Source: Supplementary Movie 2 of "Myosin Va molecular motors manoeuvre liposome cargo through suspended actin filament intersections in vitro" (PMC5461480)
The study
The authors string fluorescent actin filaments between 3 µm silica beads so that they cross above the glass, add lipid vesicles carrying myosin Va motors, and test how the motors carry cargo where two filaments cross. There are no cells: chicken skeletal actin, purified double-headed myosin Va, 1 mM ATP.

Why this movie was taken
It is one example of a single motor-coated liposome (about 350 nm diameter, about 10 motors free to diffuse on its surface) at a suspended 3D crossing. Yellow is the liposome's lipid dye (mostly given as DiI; one methods passage says DiO), shown as coarse camera pixels; the motors themselves are not labelled. The dotted lines are actin (Alexa 647-phalloidin), a super-resolution STORM reconstruction overlaid on the liposome movie; their colour codes height (Z), with no colour key in the frames. Single panel, viewed as a 2D projection. Liposome exposure 100 ms; playback 3x real time; no clock. Scale bar 500 nm.

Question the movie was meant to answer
How does the liposome move relative to the two actin filaments and their crossing over time?

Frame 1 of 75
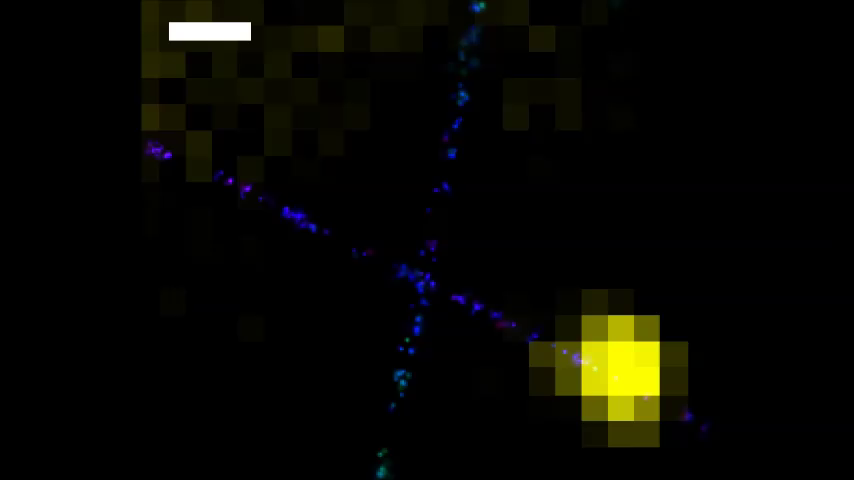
A reconstituted transport system, with no cell around it: a fluid lipid vesicle carries about ten myosin Va motors that can diffuse across its membrane, and two actin filaments suspended above the glass serve as its tracks. From other work, each double-headed motor walks hand over hand in roughly 36 nm steps toward the filament's barbed end, spending one ATP per step, and 1 mM ATP keeps stepping near full speed. Because the motors spread over the vesicle surface, some could reach a second filament while others still hold the first. The crossing therefore tests whether the team passes straight on, turns, stalls in a tug-of-war or lets go.

At the start, the liposome lies over one arm of the shallower-sloping filament, about 1.3 µm from the crossing and well beyond reach of the other filament. Its motors are probably bound only to this track, though they are unlabelled and one frame cannot show attachment or movement. The lipid signal is blurred wider than the 350 nm vesicle. The steeper filament's height code shifts the same way along both of its arms, so this track bows in depth rather than simply tilting. Where the filaments cross, their codes are similar, which suggests a modest gap that motors could span; without a key, the gap and which filament lies on top are unknown. Filament polarity is also unmarked, so only the liposome's motion can suggest where the barbed end lies.

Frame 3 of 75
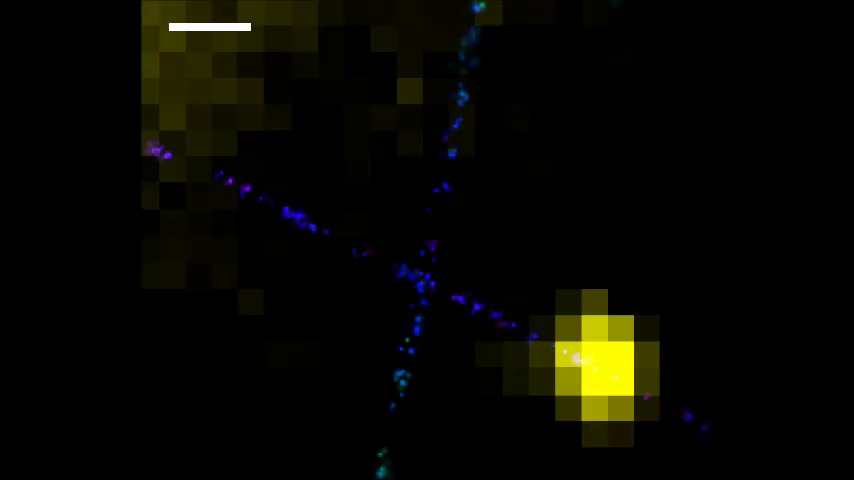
The liposome is held by the shallower filament and may be starting to walk along it toward the crossing. Over these two frame intervals, the centre of its lipid signal moves roughly 100 nm in that direction, while also wobbling across the track. That distance equals about three 36 nm myosin Va steps, but it is smaller than one camera pixel, and a vesicle rocking on its motors could produce some of it. Directed transport is therefore still tentative.

Attachment is better supported. In water, a free 350 nm vesicle would diffuse roughly 0.7 µm in 100 ms, yet this one stays over its filament, so at least one motor is probably bound. How many motors share the load is not visible.

If the advance continues, this filament's barbed end lies on the far side of the crossing. The liposome is still about 1.2 µm away from it, too far for its motors to reach the second filament.

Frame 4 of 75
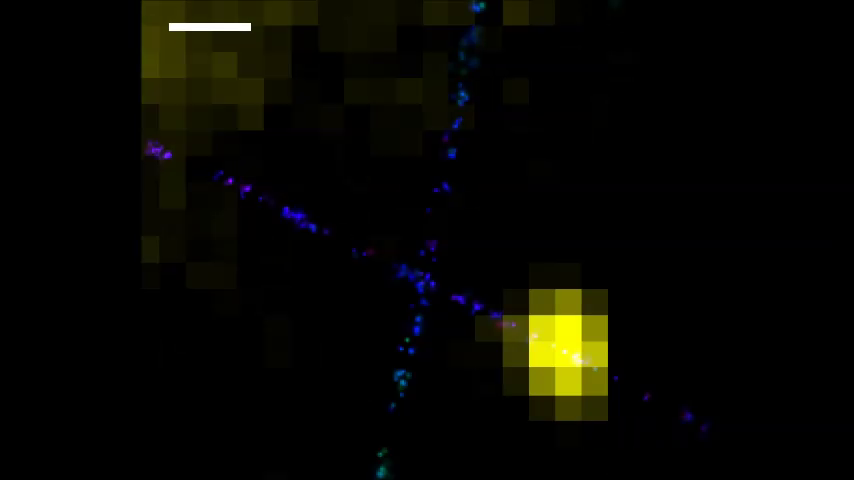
The myosin Va team now appears to be carrying its liposome along the shallower filament. In a single frame interval the lipid signal's centre shifts about 240 nm toward the crossing, almost parallel to the track, and stays over it. This strengthens the tentative case for directed walking: random rocking should also swing the vesicle sideways, and net travel since the start is now about 350 nm, roughly ten 36 nm steps.

The advance is uneven, larger than over the previous two intervals together. Motors probably step while the vesicle pivots on its tethers, so part of this jump may be a forward swing about bound motors. The actin overlay is a fixed reconstruction and would not reveal filament flexing. Without a clock, speed remains uncertain.

If the direction holds, the barbed end lies beyond the crossing. The liposome is still about 0.9 µm from it, so the second filament probably plays no part yet.

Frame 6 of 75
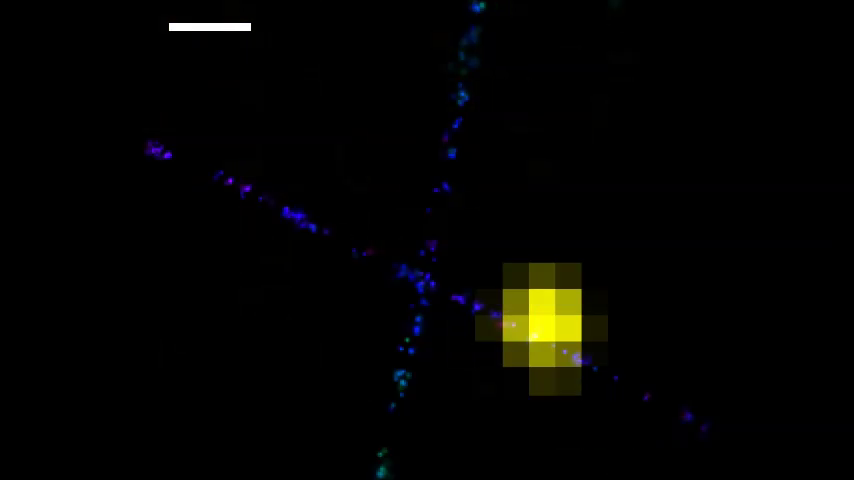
The myosin Va team keeps carrying its liposome toward the crossing, and the advance is now more even. The lipid signal's centre moves roughly 70-80 nm along the shallower filament in each of these two frame intervals, about two 36 nm steps each time. Net travel since the start is about 500 nm, all in one direction. Rocking alone would not keep adding up like this, so directed walking is now the best reading, with the barbed end beyond the crossing.

The vesicle's centre has also shifted perhaps 75 nm to one side of the track, toward the upper arm of the steeper filament. A 350 nm vesicle hanging from flexible motors could swing this far, or its motors could be following a slightly helical path around the suspended filament. A shift of half a camera pixel cannot separate these.

The liposome is still about 0.8 µm from the crossing, so only one track is probably engaged.

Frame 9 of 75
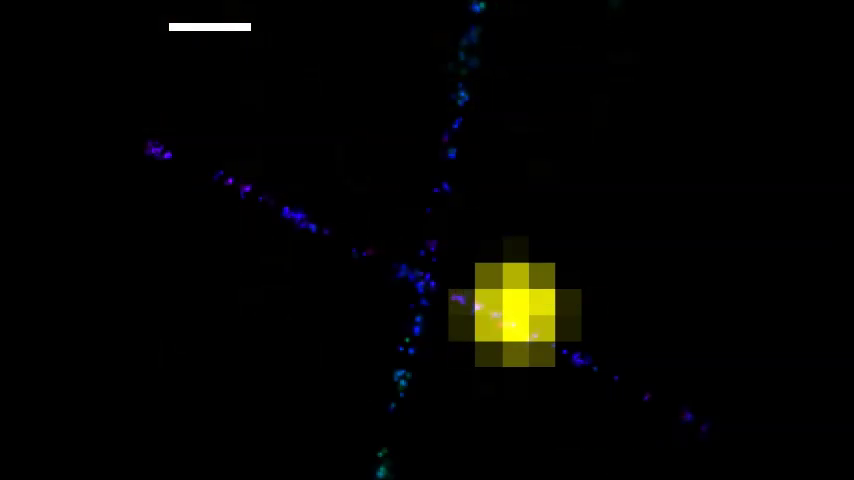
The myosin Va team carries its liposome another 190 nm or so toward the crossing, about five 36 nm steps, bringing net travel to roughly 0.7 µm with no reversal. Progress is uneven: the vesicle advances, almost stalls for one frame interval, then advances again. A motor waiting to step, or one still bound behind and holding the vesicle back, could cause such a brief lag, but the lag is near the limit of what these coarse pixels resolve.

The vesicle's centre stays about 80-90 nm off the track, on the same side as before. This favours a steady lean, with the liposome carried along one flank of its filament, over the free swinging I suggested earlier, although a misaligned actin overlay would look the same.

The crossing is now about 0.6 µm from the vesicle's centre, leaving about 0.4 µm between its membrane and the steeper filament. That is still several times a myosin Va's reach, so only the first track is probably engaged.

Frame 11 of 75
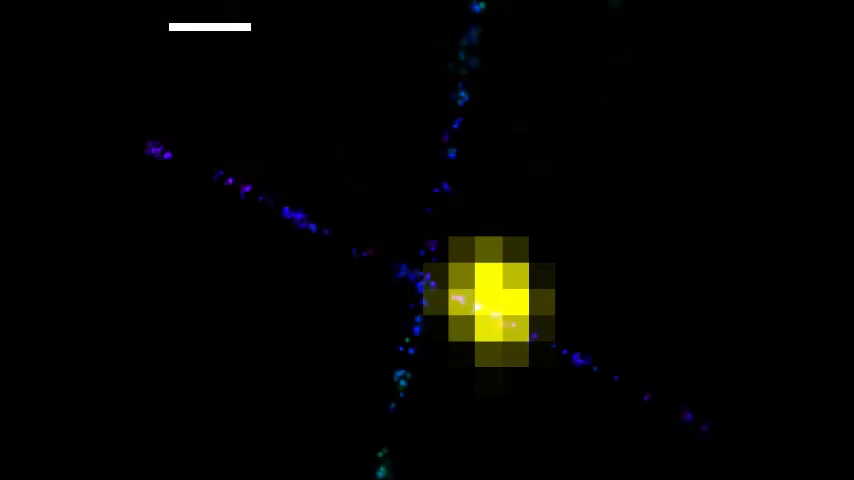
The myosin Va team keeps walking its liposome toward the crossing without pausing. The centre of the lipid signal advances about 150 nm along the shallower filament, roughly four 36 nm steps. The first interval looks faster than the second (about 100 nm, then 55 nm), but that difference is too small to call a slowdown. Net travel is now about 0.85 µm.

The vesicle still leans about 80 nm to the same side of its track, as it has for roughly 0.35 µm of travel. In other work, myosin V spirals slowly around suspended actin, about one turn per 2 µm, so this short stretch could be a steady lean or part of a spiral.

The vesicle's centre is now about 0.45 µm from the crossing. Although its blurred signal touches the steeper filament, a 350 nm membrane would still end roughly 0.25 µm short in this projection, more than twice a motor's reach. The second track is probably not engaged yet.

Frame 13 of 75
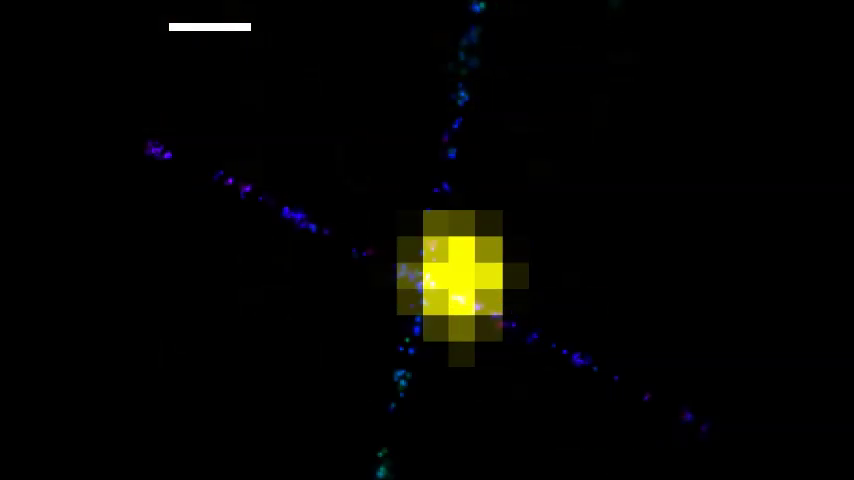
The myosin Va team brings its liposome to the crossing without slowing. The centre of the lipid signal advances about 250 nm along the shallower filament, roughly 120-140 nm in each interval, or about seven 36 nm steps in all. Net travel is now about 1.1 µm.

The vesicle's centre lies only about 0.2 µm from the crossing, and a 350 nm membrane would now roughly touch the steeper filament in projection. For the first time, motors diffusing over its surface could plausibly reach that second track, provided the two filaments are close enough in height. Nothing yet shows that they have bound: opposing motors should slow or deflect the cargo, and its advance stays steady.

The vesicle's lean toward the steeper filament's upper arm may have grown from about 80-90 nm to about 120 nm. This could be slow spiralling, rocking or an early pull from the second track, but the change is only a fraction of a camera pixel.

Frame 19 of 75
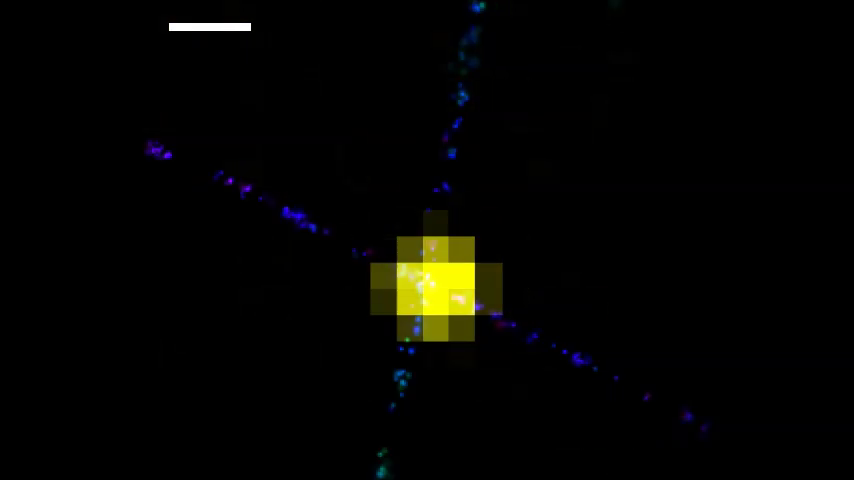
The liposome's run has given way to a stall at the crossing, where its myosin Va team can probably now bind both filaments. Over the first three intervals the vesicle's centre still advances, by roughly 80 nm along the shallower filament. Forward motion then stops: it gains less than 10 nm in the next three, where its earlier pace would have added more than 200 nm, so this lag is longer than the single-interval one seen before.

The vesicle is not fully still, however. Over the whole interval its centre slides, unevenly, about 110 nm sideways, away from the steeper filament's upper arm. That removes its lean and leaves it over the original track, about 65 nm short of the crossing and close to the steeper filament. This argues against a steady lean; new attachments, spiralling or a pivot could explain it.

Motors on the steeper filament pulling against those on the first could stall the cargo in a tug-of-war. The filament could also simply block its path: in simulations, motors fit under a crossing filament while their cargo does not, so the cargo must dip to one side to pass (PMC3573032). No turn onto either arm of the steeper filament is secure yet.

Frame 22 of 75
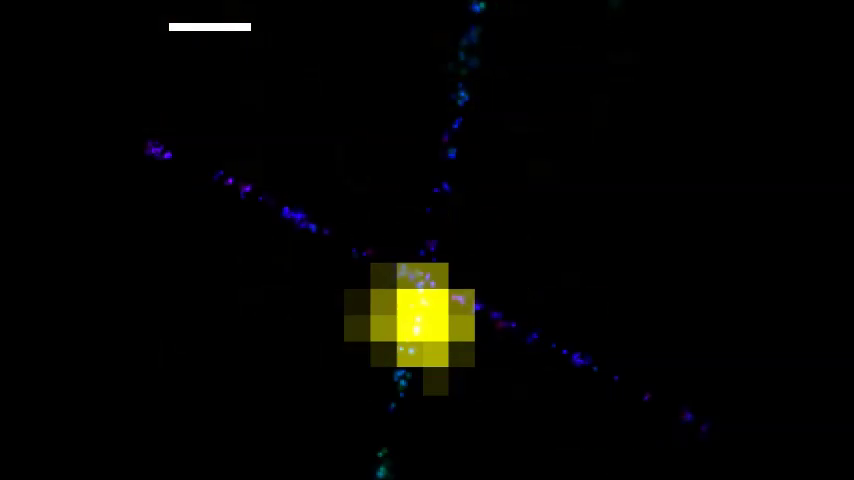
The myosin Va team is breaking its stall and starting to turn its liposome onto the steeper filament. The vesicle holds for one more frame interval, then shifts roughly 100 nm in each of the next two. It passes the crossing and heads along this filament's lower arm, opposite the side it leaned toward earlier. Its centre is now about 0.2 µm from the crossing, within about 50 nm of the steeper track.

Motors on the second filament have therefore probably bound and are winning a tug-of-war, perhaps as those on the first let go. This weakens the idea that the filament merely blocked the path: an obstacle would stop the cargo but not draw it along a new track. If the motion continues, the steeper filament's barbed end lies down this arm.

The turn is not yet secure. In projection, the vesicle's edge still nearly touches the first filament, so motors could remain attached there, and a swing about those tethers could explain part of the shift.

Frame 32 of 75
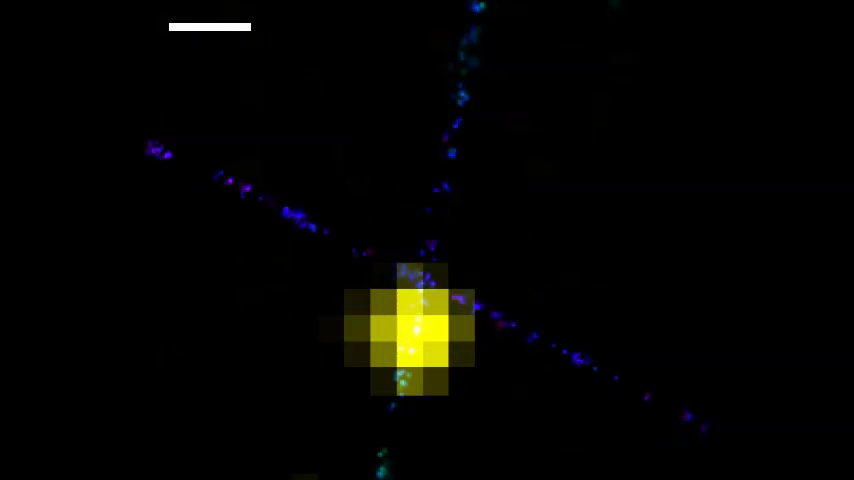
The liposome's turn onto the steeper filament has stalled, probably because its myosin Va team still pulls on both tracks. The vesicle's centre shifts about 85 nm farther down the lower arm in the first three frame intervals. It then stays within about 20 nm for the next seven, well under one camera pixel, whereas its earlier pace would have carried it more than half a micrometre.

The centre now lies over the steeper filament, about 0.3 µm from the crossing, leaving a projected gap of roughly 0.1 µm between a 350 nm membrane and the first filament. That is near a myosin Va's full reach, so a stretched motor could still tether the vesicle there and balance those pulling down the new arm. The gap could be larger in depth.

The hold strengthens my earlier caution that part of the turn was a swing on tethers. If the first track has already been released, a slow or inactive motor on the steeper filament could also cause the pause, so neither the turn nor this filament's polarity is settled.

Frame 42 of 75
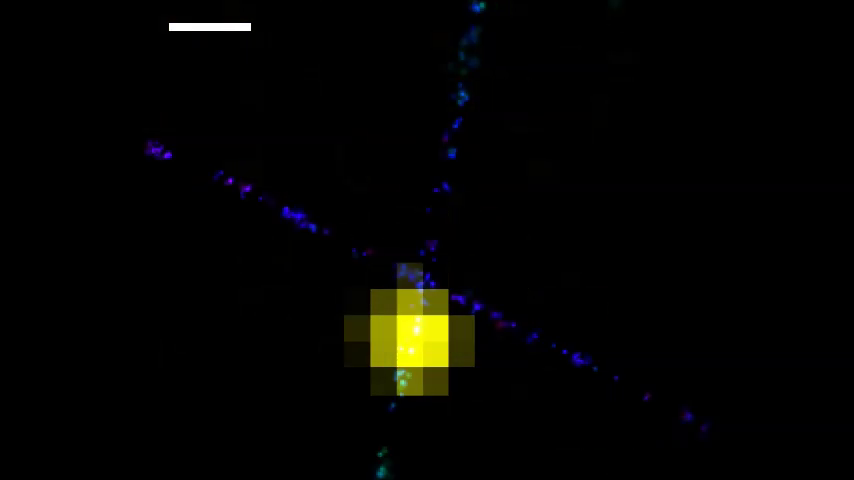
The myosin Va team remains almost stalled, holding its liposome on the lower arm of the steeper filament, now about 0.35 µm past the crossing. The vesicle stays put for the first few frame intervals, then its centre shifts about 40 nm farther down the arm. That is only about one 36 nm step, but it exceeds the recent wobble of roughly 10 nm, so slow stepping may have begun. Midway, the vesicle also swings about 40 nm toward the first filament's arrival arm and returns within a few frames, as a cargo rocking on its tethers would.

The hold is now several times longer than the pause at the crossing. At 1 mM ATP, a freely stepping motor should have taken many steps, so ordinary waiting between steps is unlikely. Something lasting is probably resisting: motors still tethered to the first filament, an inactive motor, or an obstacle on the new track.

The small wobble fits a vesicle pulled taut between opposing attachments, as in a balanced tug-of-war. Several motors gripping the steeper filament alone could steady it equally well. Movement down this arm or back toward the first filament would help decide.

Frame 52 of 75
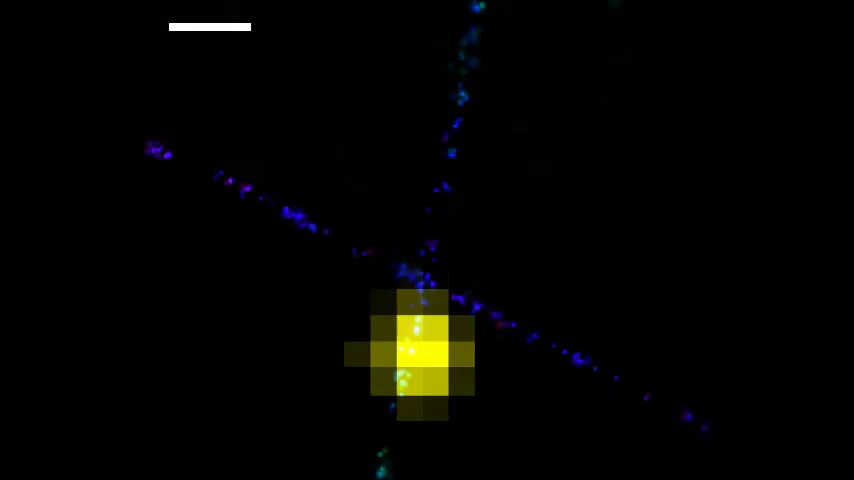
The stalled liposome shifts sideways across the steeper filament, and its myosin Va team seems to creep it farther down the lower arm. Early in this interval, within about two frame intervals, the vesicle's centre moves roughly 80 nm across the track toward the first filament's arrival arm, and it stays there. One attachment may have let go or formed, leaving the cargo leaning on the track's other flank.

The centre also moves about 70 nm down the arm over the whole interval, with one brief slip back. That is only about two 36 nm steps and under half a camera pixel, but it exceeds the recent wobble. The pace is less than a tenth of the run on the first filament, so the motors are probably stepping against a load rather than freely. Slow drift relative to the fixed actin overlay could mimic this.

The projected gap between a 350 nm membrane and the first filament has widened to perhaps 0.2 µm, beyond a myosin Va's normal reach. A tether there now seems less likely, unless the suspended filaments or membrane are being pulled toward each other. A slow motor on the steeper filament could also hold the cargo back. The direction modestly favours a barbed end down this arm, but the turn is still not secure.

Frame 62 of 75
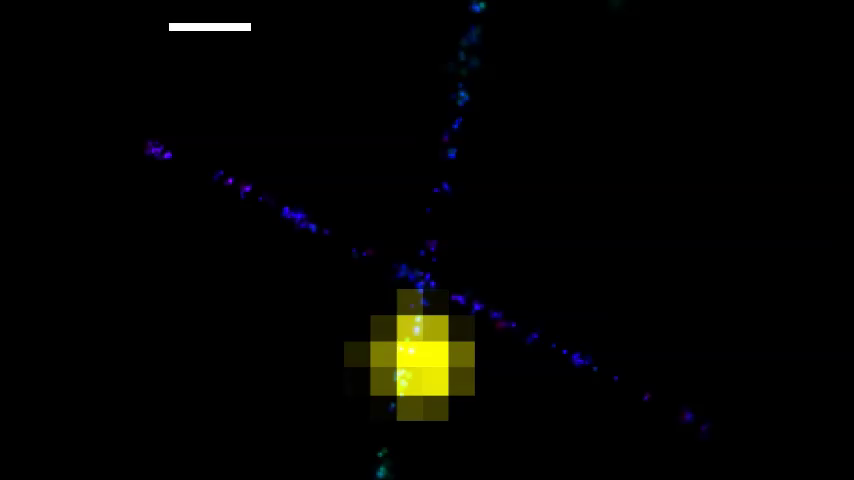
The myosin Va team continues to creep its liposome down the steeper filament without breaking into a free run. The vesicle's centre shifts about 35-40 nm farther down the lower arm, roughly one 36 nm step, mostly in the first few frame intervals, and then almost holds. The same direction as before favours slow stepping against a load, although rocking or overlay drift could add to so small a shift.

The centre is now roughly 0.45 µm past the crossing, leaving a projected gap of about 0.25 µm between a 350 nm membrane and the first filament. A normal tether to that filament therefore remains unlikely, unless the suspended filaments flex toward each other. A slow or inactive motor on the steeper filament, or an obstacle there, explains the resistance more easily.

The vesicle keeps the sideways position it took up earlier, with its centre about 75-80 nm from the steeper filament, on the side of the first filament's arrival arm. A sideways pull could do this, but so could a vesicle riding its track's flank. Overlay misalignment alone is less likely, because the vesicle sat over the track before it shifted.

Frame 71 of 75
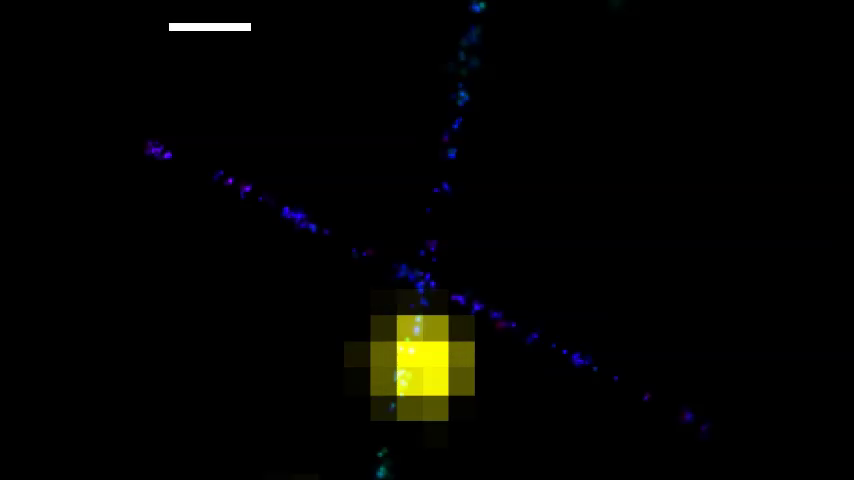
The myosin Va team still holds its liposome on the steeper filament's lower arm, now almost 0.5 µm past the crossing, without a free run, going back or letting go. Its centre edges about 20-25 nm farther down the arm, less than one 36 nm step. Any single move is within the wobble between frames, but the trend continues in the same direction as before, at a few nanometres per frame. Slow loaded stepping therefore remains possible, and so does drift against the fixed actin overlay.

Such tight confinement means at least one motor, and probably several, remains bound, since a free vesicle would have diffused away. Stepping under low load should have carried it well down this arm, so a slow or inactive motor, or something partly blocking the track, is more likely. Opposing pull from the first filament is possible only if the filaments flex or the membrane deforms, because the projected gap is now nearly 0.3 µm.

The vesicle still leans about 90 nm toward the first filament's arrival arm. This actin changes height beneath it, and the projection would hide some climbing or descending. However, the lipid signal stays compact, which gives no sign of a large move in depth. The turn therefore remains incomplete.

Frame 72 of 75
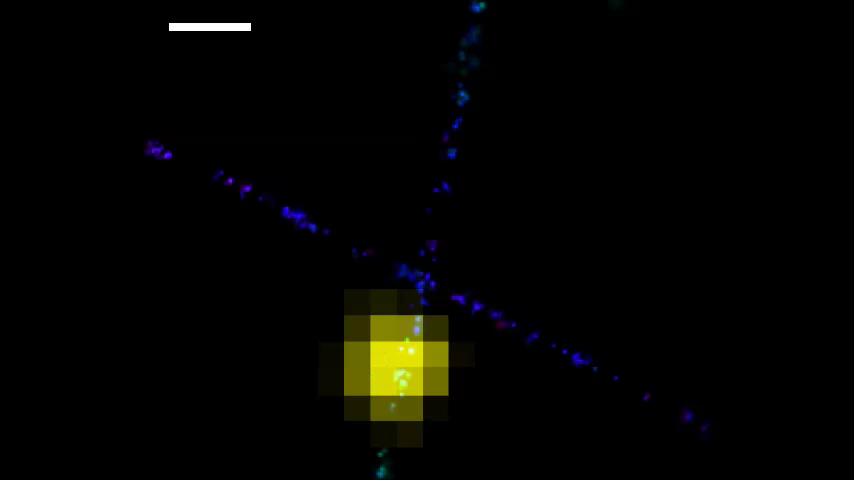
The long-held liposome has abruptly swung across the steeper filament rather than walked along it. In one frame interval the centre of its lipid signal shifts about 150 nm, almost all of it at right angles to this track. That far exceeds the recent wobble, while the change along the lower arm is only about 40-45 nm. The signal is also spread and dimmer at its peak, as expected if the vesicle moved during the exposure.

The vesicle had been displaced about 90 nm toward the first filament's arrival arm and now sits about 50 nm to the other side of the steeper track. A sudden recoil like this would fit release of an attachment that had been pulling the vesicle sideways, leaving other motors to hold it. A pivot around those bound motors would look similar. A fixed overlay misalignment cannot explain an offset that changes side, although an abrupt stage shift could mimic the jump.

The myosin Va team still holds the cargo. If the swing removed whatever resisted stepping, movement down this arm should now resume.

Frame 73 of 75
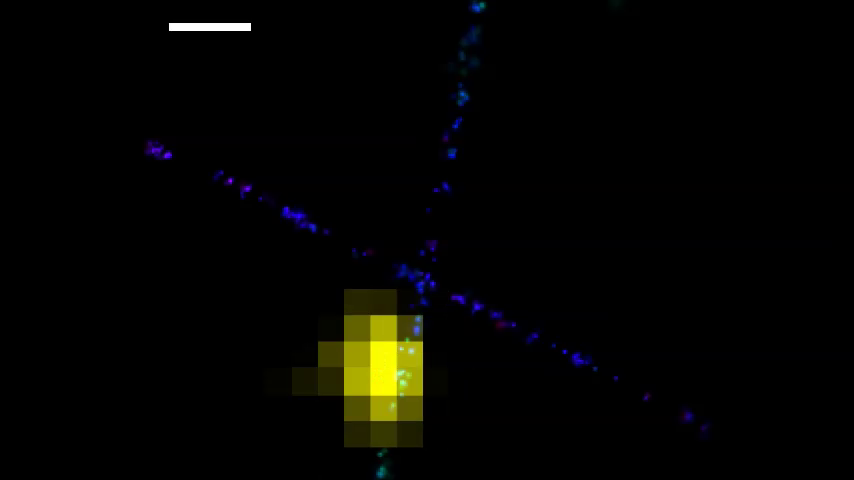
The liposome keeps swinging sideways, so its myosin Va attachments have probably loosened. The centre of its lipid signal moves another 85 nm or so across the steeper filament, in the same direction as the last jump, and about 40-45 nm farther down the lower arm. It now sits roughly 140 nm off the track, on the side of the first filament's onward arm, opposite the side it leaned toward during the long hold. A 350 nm vesicle can hang that far out on one or a few bound motors, so the cargo need not have let go.

This weakens my picture of a single recoil that settled over the filament. Loss of several attachments, leaving the vesicle to pivot around those that remain and roll to the track's other flank, now fits better. Part of the advance down the arm could be resumed stepping, but a pivot would also produce it.

The lipid signal becomes longer along the track but no wider across it. Defocus would blur it in every direction, so rocking along the track during the 100 ms exposure, or a stretched membrane, fits better. A faint extension also points away from the track; a pulled membrane tube is possible but less likely, since no actin is seen there for motors to pull against.

